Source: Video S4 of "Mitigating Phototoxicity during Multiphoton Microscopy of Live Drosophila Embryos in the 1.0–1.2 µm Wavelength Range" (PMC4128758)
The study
The authors use third-harmonic generation (THG) microscopy, which needs no label, to film living Drosophila embryos. They test how imaging rate, wavelength and pulse duration affect development, and use the chosen settings for 3D time-lapse imaging.

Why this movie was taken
To try label-free 3D imaging for comparing a mutant with wild type. Two unstained embryos are shown as 3D renderings of the ventral side during gastrulation (stages 5–8): sna- (snail mutant) on top, wild type below. There is no fluorescent marker; the signal is THG, and in these embryos lipid droplets contribute to the contrast. The paper does not explain the yellow-brown and grey tones, nor say which end is anterior. Stacks have 30 planes 3 µm apart, 40 s per stack, imaged continuously; original sampling 0.75 µm per pixel, no scale bar in the frames shown. The printed clock runs from 0 to 25 min; 64 frames at 40 s would be longer, so the time per movie frame is unsure.

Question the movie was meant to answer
How do cell and tissue movements on the ventral side compare between the two embryos over time?

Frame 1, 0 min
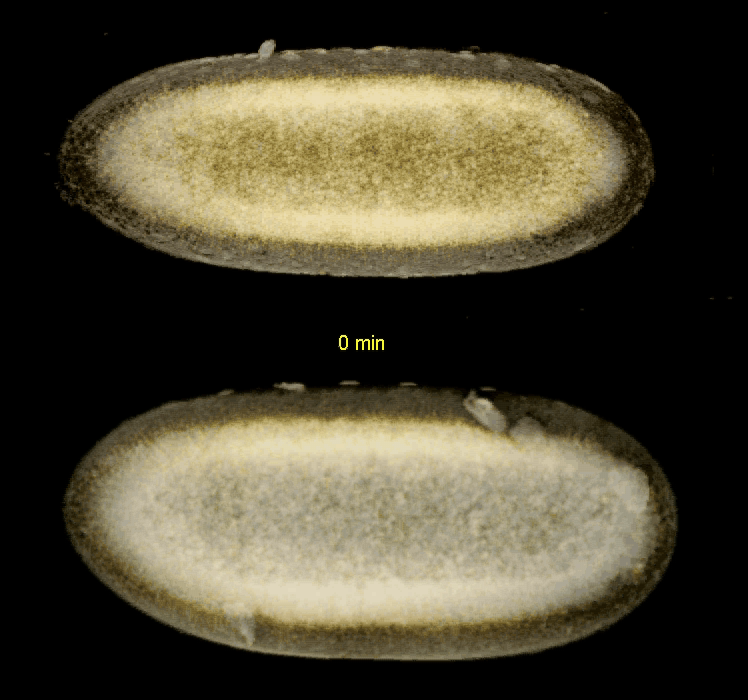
Both embryos are at or near the end of the blastoderm stage, when a single epithelial layer surrounds the yolk and gastrulation has not visibly begun. Each ventral surface is smooth and finely mottled from pole to pole, with no midline groove or transverse fold, which fits stage 5, although individual cell outlines are not clear enough to judge how far cellularisation has gone. The signal is label-free and comes partly from lipid droplets, so the brighter flanks probably reflect droplet- or yolk-rich cytoplasm seen through the curved cell layer. The tonal difference between the embryos is not evidence of a genotype effect.

From other work, Twist and Snail specify a ventral strip of mesoderm precursors. Fog and T48 signalling then activates Rho and apical myosin II, and the cells constrict, shorten and fold inward as the ventral furrow. Snail is needed for this contractility and represses ectodermal genes in the mesoderm. Without it, the ventral cells largely fail to invaginate, while germband extension, driven mainly by polarised myosin in the lateral ectoderm, and posterior midgut invagination can still proceed.

The comparison therefore asks which ventral movements depend on Snail. At this point the two embryos share essentially the same unfolded form.

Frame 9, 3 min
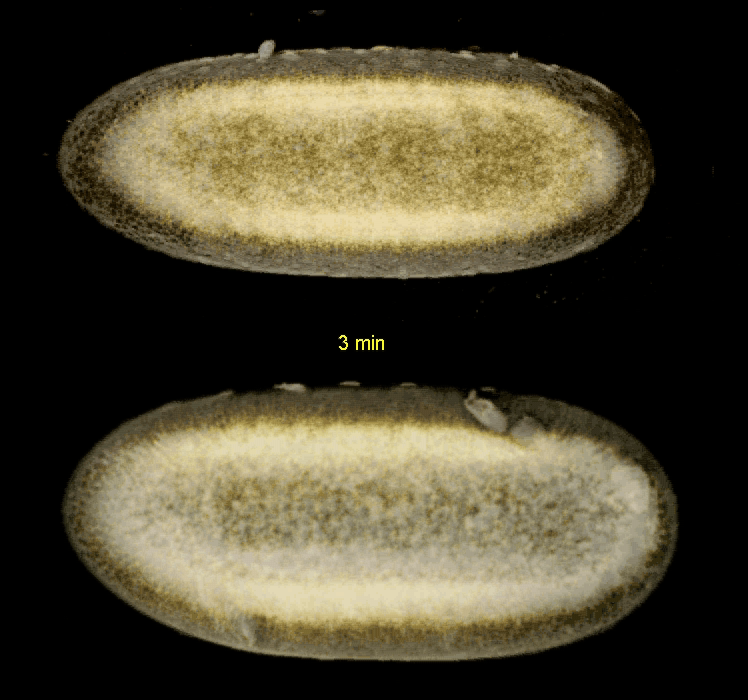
In the wild-type embryo, the ventral epithelium is probably starting the cell-shape changes that come before furrowing. A broad band along its midline gradually becomes coarser and darker, most clearly from about 2 min, while the flanks stay bright and smooth. There is still no groove, so the sheet has not visibly folded.

In other wild-type embryos, mesoderm precursors first flatten apically and then constrict in an unsynchronised way, as pulses of apical myosin tighten some cells before their neighbours. A patchwork of slightly recessed and still-domed apices could produce this mottling. Lipid droplets moving within the cells could do the same, and single cells are not resolved well enough to tell.

The snail mutant's midventral surface keeps its fine texture with little net change. That fits a lack of Snail-dependent contractility, but the mutant may simply be slightly younger, so the difference is not yet evidence of failed invagination.

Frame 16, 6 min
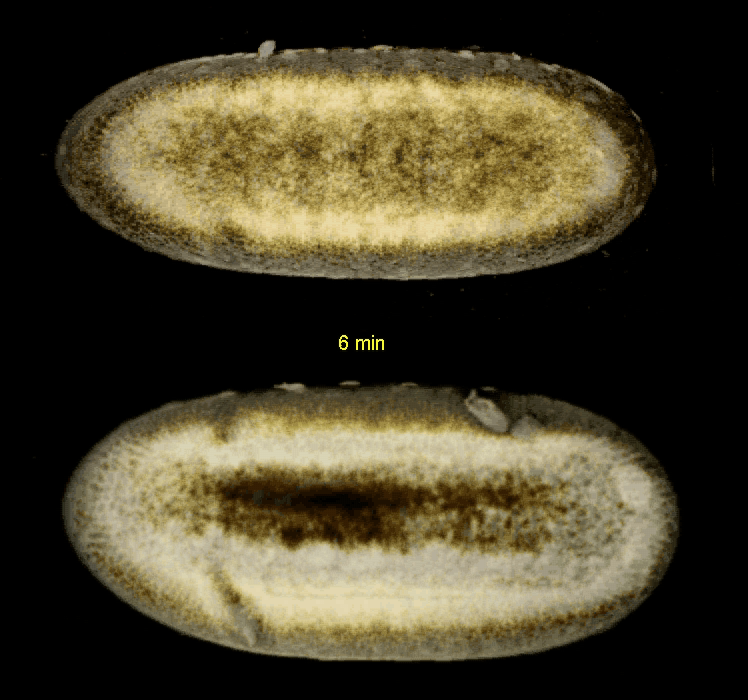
The wild-type mesoderm precursors are now bending the ventral epithelium inward: the midventral band darkens patch by patch and then deepens into an off-centre longitudinal trough. It starts in the half nearer one end and extends toward the other, while the opposite part of the band remains a mosaic. This supports unsynchronised apical constriction over droplet movement alone, with myosin tension probably spreading through cell junctions until the sheet buckles. The sharp border with the bright flanks probably marks the edge of the mesoderm domain.

From about 4 min an oblique cleft also opens and lengthens on one flank, and a matching notch appears opposite. This is probably the cephalic furrow, which would make that end anterior. The small pale body where the cleft begins is not part of the fold, since it has sat there unchanged from the start.

The snail mutant's midventral cells darken only diffusely, with scattered spots but no trough. One flank may be indenting faintly near the same end, so the mutant may not be simply younger, but that remains uncertain.

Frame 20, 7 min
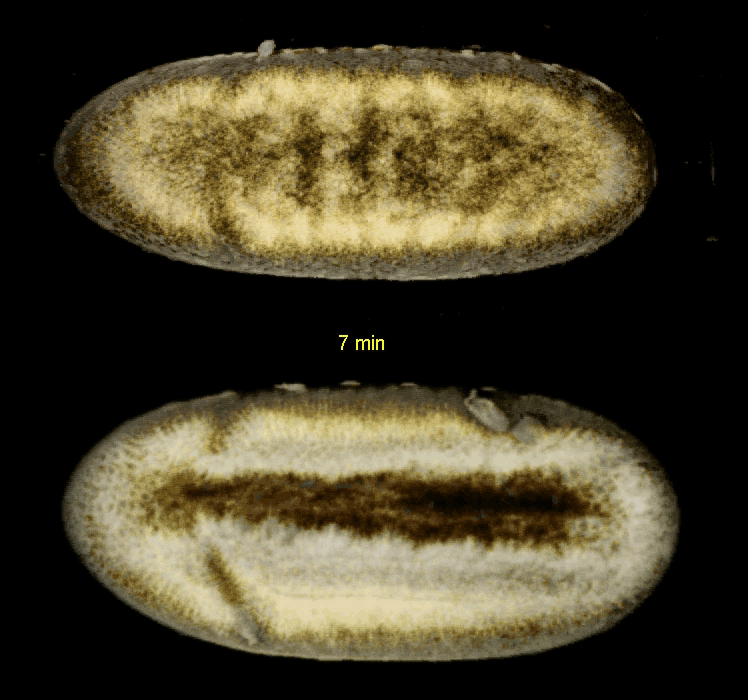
The wild-type mesoderm precursors now fold inward along almost the whole ventral furrow. The posterior mosaic consolidates into a continuous trough, and its darkest part shifts from mid-anterior to posterior. Further forward the band lightens and narrows as the lateral ectoderm closes toward the midline, probably because constricted cells are being drawn inside; why the groove floor lightens is unclear. The cephalic furrow lengthens ventrally on both flanks.

The posterior ventral tissue of both embryos also begins to slide toward the posterior pole, at 1–2% of embryo length per minute of printed time in wild type and about half that in the mutant, which fits the onset of germband extension.

The snail mutant's midventral diffuse darkening sharpens into several short transverse patches, the central ones roughly a tenth of the embryo length apart. These are probably shallow dips. Little shortening along the axis is measurable between them, which argues against simple buckling by end-to-end compression; segmental patterning may set their positions. Residual contractility is less likely, because other work reports none in snail mutants (PMC11081494).

A cleft clearly deepens on one mutant flank, with a weaker notch opposite, matching the wild-type cephalic furrow, so this fold does not require Snail.

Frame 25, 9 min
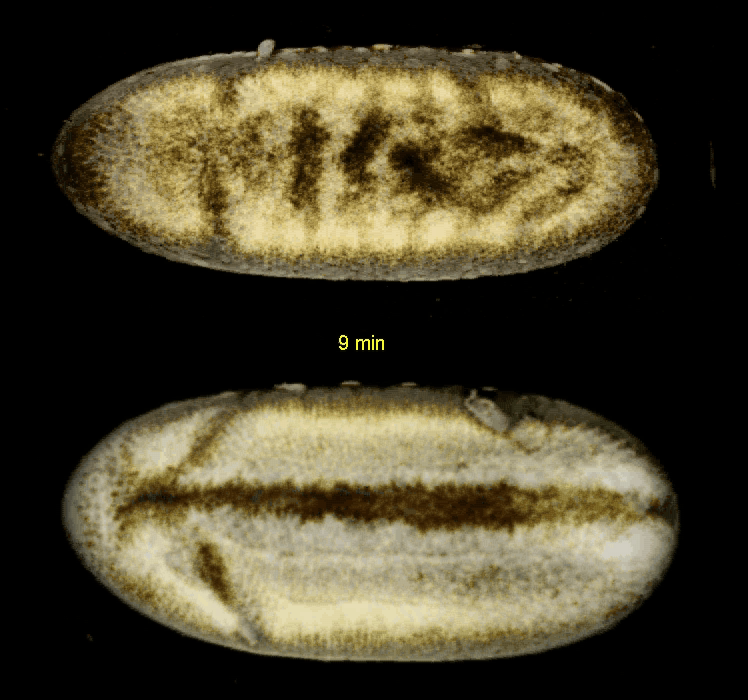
The wild-type mesoderm precursors are going inside, and the lateral ectoderm is closing over them. The furrow narrows along most of its length, and because its posterior floor lightens while still broad, darkness alone does not measure depth. Its posterior tip opens as a notch at the pole by about 8 min, and a gap appears between the pole and the shell. Other embryos also draw their poles inward as the furrow contracts (PMC9187723), although a posterior midgut lip could contribute. The anterior tip spreads into a short transverse fold in the head, probably at the anterior midgut region. The cephalic furrow on one flank nearly meets the ventral furrow.

Ventral tissue now flows apart in both embryos, forward in the anterior and backward in the posterior, as expected when germband extension begins. Wild-type posterior flank cells form oblique rows, probably strained by these movements.

The snail mutant's midventral sheet forms separate folds instead of one furrow. Transverse patches sharpen, the central one turns diagonal, and posterior ones form a chevron where backward flow is fastest, so shear and stretch probably reorient them. Its cephalic furrow is now clear on both flanks, confirming that folding there does not need Snail.

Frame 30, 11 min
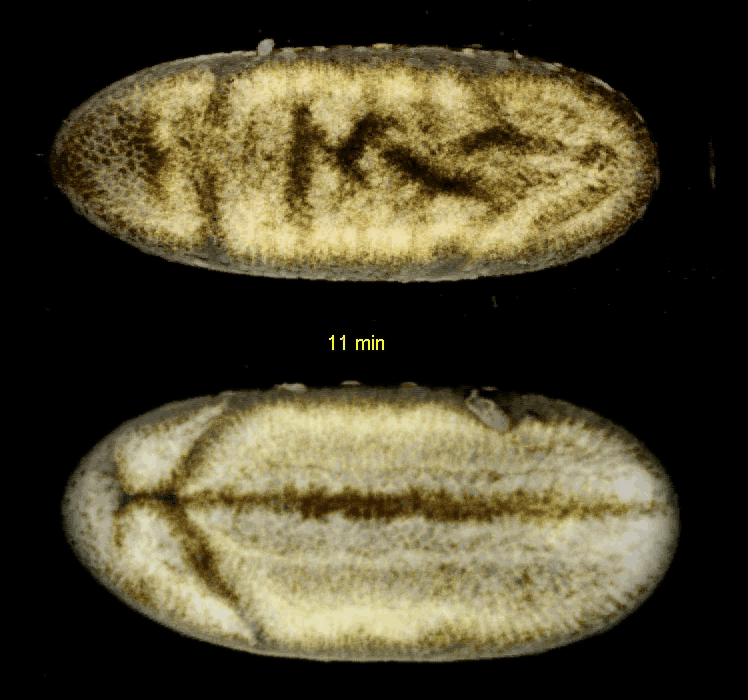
The wild-type ventral ectoderm is sealing over the mesoderm. The furrow shrinks to a thin seam first toward its two ends, while the middle stays broader, so its two edges have not all met. The polar notch closes by about 10 min along with the seam, which favours the furrow's end over a midgut lip. The cephalic furrow now joins the ventral furrow from both flanks as a V, and the short transverse head fold ahead of it sharpens. Posterior ventral tissue streams toward the pole at 3–4% of embryo length per minute, and flank cells there form clearer fanned rows.

The snail mutant's ventral sheet, still outside, streams the same way but at only about half that speed, its fastest so far. The line dividing forward from backward flow lies near 55–60% of its length from the head, against about 40% in wild type. From other work, the invaginating posterior endoderm pulls on the germband even when mesoderm invagination is blocked (PMC4636290), so such a pull may act here too.

The central diagonal fold lengthens posteriorly and narrows, its anterior neighbour bends into a fork, and the posterior chevron draws into lines converging toward the pole, as expected in tissue stretched along the axis. A new dark arc in the head, most distinct by 11 min, resembles the wild-type head fold and may also lie at the anterior midgut region.

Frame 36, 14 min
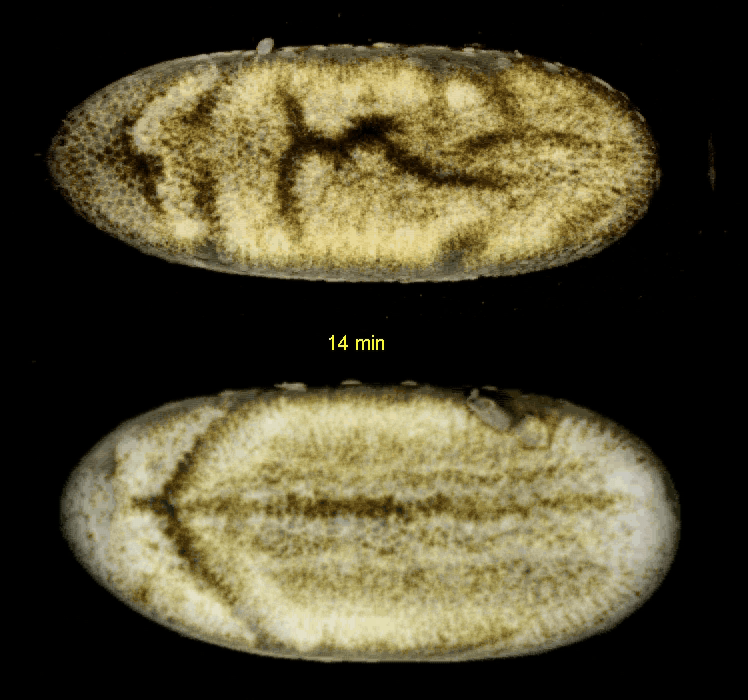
In the snail mutant, the ventral sheet, still outside, joins its separate folds into one crooked crease. The transverse fold meets the fork by about 12 min, and the diagonal fold links up soon after, its rear swinging parallel to the body axis. Mid-body tissue moves forward faster than the tissue ahead of it yields, so the sheet is crowded along the axis around the transverse fold, while behind mid-body it is stretched backward. Sideways closing of the flanks is much weaker on this surface, so the crease probably forms more from this flow and shear than from a squeeze toward the midline. Near the posterior pole, the chevron's lower arm fades and a dark spot disappears as tissue slides toward the pole. New indentations deepen on both posterior flanks, their identity unclear. The head infolding becomes an angular cleft behind which a bright ridge rises.

In wild type, the ectodermal edges keep closing: the middle seam fades to a mottled line, and its posterior end no longer reaches the pole, where smooth bright tissue now lies. Ventral tissue keeps streaming backward at 2–3% of embryo length per minute, so germband extension is probably carrying the seam's end around the pole. The head's transverse fold fades. The cephalic furrow remains a sharp V across the midline, whereas the mutant's two sides stay less clearly joined.

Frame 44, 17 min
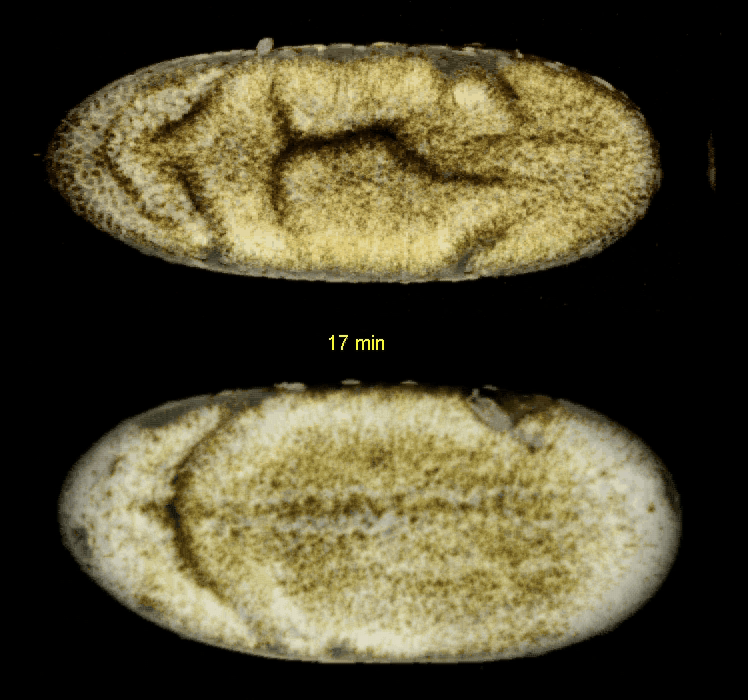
In the snail mutant, ventral tissue that never went inside now moves toward the head across the whole front third, at close to 1% of embryo length per minute, its fastest forward movement. The inner ends of the cephalic furrow swing anteriorly with it, so its nearly transverse limbs become an open V by about 16 min. They still do not meet, perhaps because uninternalised midventral cells lie between them. Germband extension could supply this push, although local head folding could also contribute. Posterior tissue has meanwhile slowed to about 0.5% per minute, so flow divides near mid-body. The head cleft shifts forward too and thins to an oblique line, suggesting partial closure or unfolding. The central crease smooths and narrows while keeping its anterior fork. One posterior flank indentation lengthens into an oblique fold; its identity remains unclear.

Wild-type ventral tissue behaves differently: almost all of it behind the cephalic furrow streams backward, at about 3% per minute posteriorly, so the forward-moving part has nearly disappeared. The cephalic furrow's V therefore begins to round at the midline instead of sharpening, and it weakens on one flank. The ventral seam fades further among mottled cells, consistent with the ectodermal edges joining over the mesoderm. The oblique posterior rows also fade as smooth tissue occupies more of the posterior end.

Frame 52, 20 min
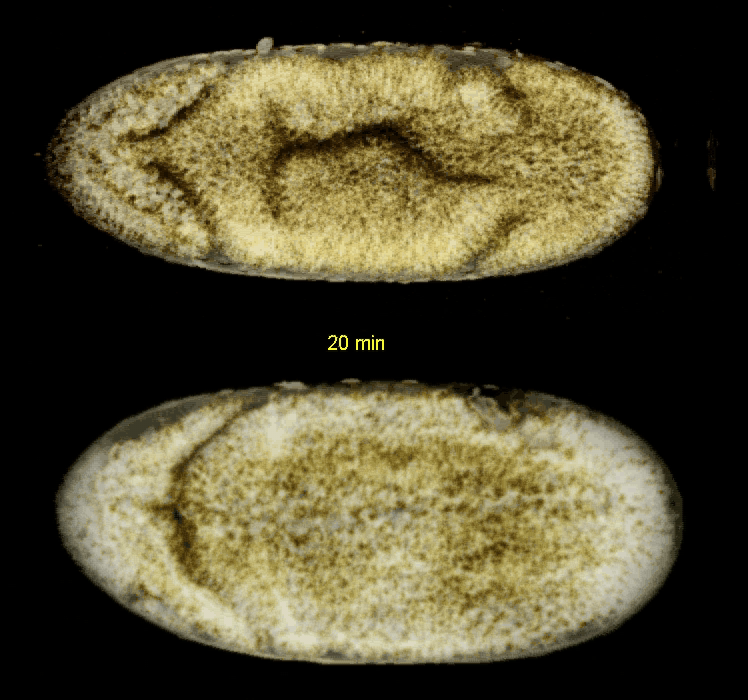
The wild-type ventral ectoderm now forms an apparently continuous sheet over the internalised mesoderm. The seam breaks up by about 18 min and is then lost among coarsely mottled cells, which fits mesectoderm cells from the two sides meeting at the midline. What the mesoderm does beneath is not visible. The coarser mottling could reflect changing cell shapes, perhaps including early mitotic rounding, or droplet redistribution. The sheet still slides backward, but at about half its earlier speed, so germband movement has slowed rather than stopped. The cephalic furrow stays sharp near the midline and fainter along one flank, where it remains a narrow line.

In the snail mutant, the midventral region keeps moving headward, though more slowly than before: the inner ends of the cephalic furrow advance while its flank ends barely shift, narrowing the V. This strengthens the idea of a midventral push, probably from germband extension. Backward flow at the posterior end has nearly ceased. The head cleft disappears among coarse, pale cells that may be rounding for the first head divisions, and the posterior converging lines flatten. The crooked central crease persists, although its fork softens and its rear shortens, so some buckles relax without producing a normal ventral furrow.

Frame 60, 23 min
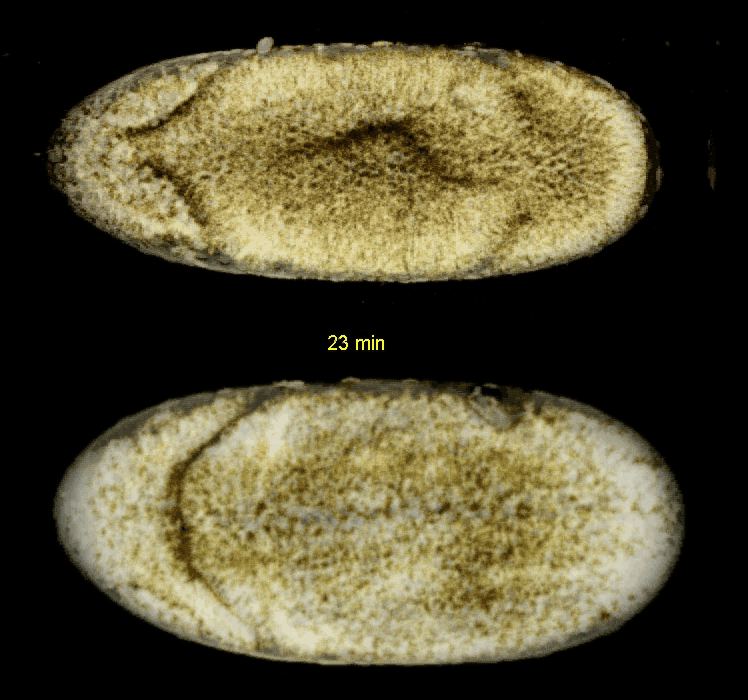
The snail mutant's uninternalised ventral sheet is now flattening. The fork and transverse fold at the front of the central crease fade through about 22 min and are essentially gone by 23 min, while the rest of the crease shallows and its rear thins. Tissue ahead of this region drifts forward and tissue behind it drifts backward, so the crease's front opens out as hidden surface returns, supporting a reversible fold. Slow axial stretching, or cells spreading their apices as compression eases, could open it. The posterior flank folds soften too, and the posterior pole draws back from the shell, leaving a narrow gap and a bright rim. Cells across the sheet look coarser and more distinct, perhaps from shape change or mitotic rounding, but no division is visible. The cephalic furrow's inner ends barely advance now, so the forward push has probably weakened, and they still do not join.

In wild type, the ventral ectoderm remains closed and keeps sliding slowly backward. The cephalic furrow's small forward notch at the midline, probably a remnant of its junction with the ventral furrow, disappears, leaving a smooth arc. Its weaker flank persists as a sharp, narrow line.

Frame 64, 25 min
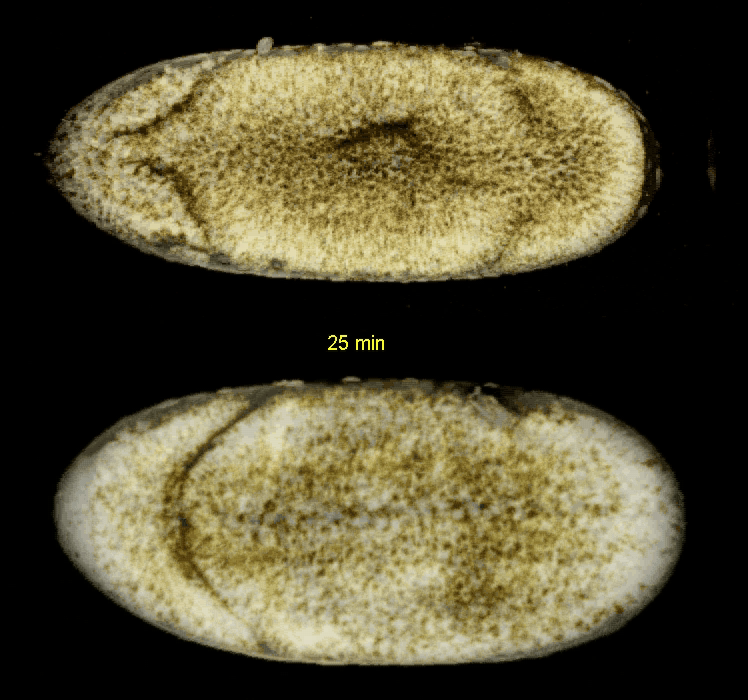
The snail mutant's uninternalised ventral sheet continues to flatten from both ends toward its middle. The central crease loses its front and its thin rear, leaving a short arc, with coarse, distinct cells just behind it. This further supports a reversible buckle, as tissue on either side still moves slowly apart. The inner ends of the cephalic furrow still do not join. They show no clear renewed advance, and the tissue behind them drifts forward only slowly, so the push has largely faded. The gap between the posterior pole and the shell widens slightly.

In wild type, the ectoderm stays closed over the mesoderm. A narrow row of paler cells with scattered dark spots becomes more continuous along the midline, probably the joined mesectoderm, although THG cannot establish cell identity. The sheet slides backward at under 1% of embryo length per minute, and the cephalic furrow persists as a continuous arc.

Across the movie, both embryos form a cephalic furrow, and in both the ventral surface flows apart along the axis as in germband extension, more slowly in the mutant. Only wild type makes an ordered ventral furrow that closes. With one embryo per genotype, this fits Snail's known role in mesoderm invagination but does not prove it.

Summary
Gastrulation turns one epithelial layer into several by local folding. From other work, Snail enables ventral mesoderm cells to constrict apically through myosin, while polarised myosin in the lateral ectoderm and a pull from the posterior endoderm (PMC4636290) extend the germband. Both embryos start smooth at 0 min. In wild type, the midventral cells darken unevenly by 3 min, buckle into a trough by 6 min and form a nearly full-length ventral furrow by 7 min. The ectoderm narrows it to a seam by 11 min and appears continuous by 20 min. In the snail mutant, the midventral cells stay at the surface. They form separate transverse dips by 7 min and sharper, partly diagonal folds by 11 min, which join into a crooked crease by 14 min. This crease largely flattens by 25 min. Both embryos form a cephalic furrow and, from about 7 min, their ventral tissue flows apart along the axis, as in germband extension. The posterior flow is about half as fast in the mutant at 11 min and nearly ceases by 20 min, while wild type keeps sliding backward.

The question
The movie answers it for the surface. Wild-type ventral movement is ordered: tissue folds along one longitudinal axis (7 min), then the ectoderm closes from the sides (11 min) into a sheet (20 and 25 min). Mutant ventral tissue folds at the same stage, but in scattered, changing directions (7 and 11 min), and its crease relaxes instead of closing over internalised cells (20 and 25 min). The flow differs too. At 11 min it divides at about 40% of embryo length from the head in wild type but 55–60% in the mutant. By 17 min almost all wild-type tissue behind the cephalic furrow moves backward, while the mutant's front third still moves headward. The causes are not shown: there is one embryo per genotype, internal mesoderm is not visible, cell identities and forces are unmarked, speeds come from a projected curved surface, and the clock is uncertain.

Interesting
1. Mutant dips at 7 min are transverse, with the central ones about a tenth of the embryo length apart, and little shortening is measured between them. Segmental patterning could set their positions better than simple end-to-end compression does. The pattern is clear here, the cause uncertain. Film several snail mutants with a pair-rule reporter and labelled myosin, and repeat with segmental patterning removed.

2. The mutant crease flattens between 20 and 25 min as tissue on either side moves apart. This suggests temporary buckling rather than stable, contractile folding. I am moderately confident. Track membranes in 3D, measure apical area and myosin, and test whether blocking germband extension prevents the crease from forming or relaxing.

3. The cephalic furrows change in opposite ways. The wild-type one joins as a V by 11 min and rounds into an arc, as the tissue behind it moves backward. The mutant one starts nearly transverse and becomes a V with an open midline gap, as the tissue behind it moves forward. Uninternalised midventral cells may be unable to fold there, or may be pushing its ends. The shapes and flows are clear, the mechanism a guess. Mark midventral cells, and ablate or cauterise tissue just behind the furrow to see whether its ends stop advancing.

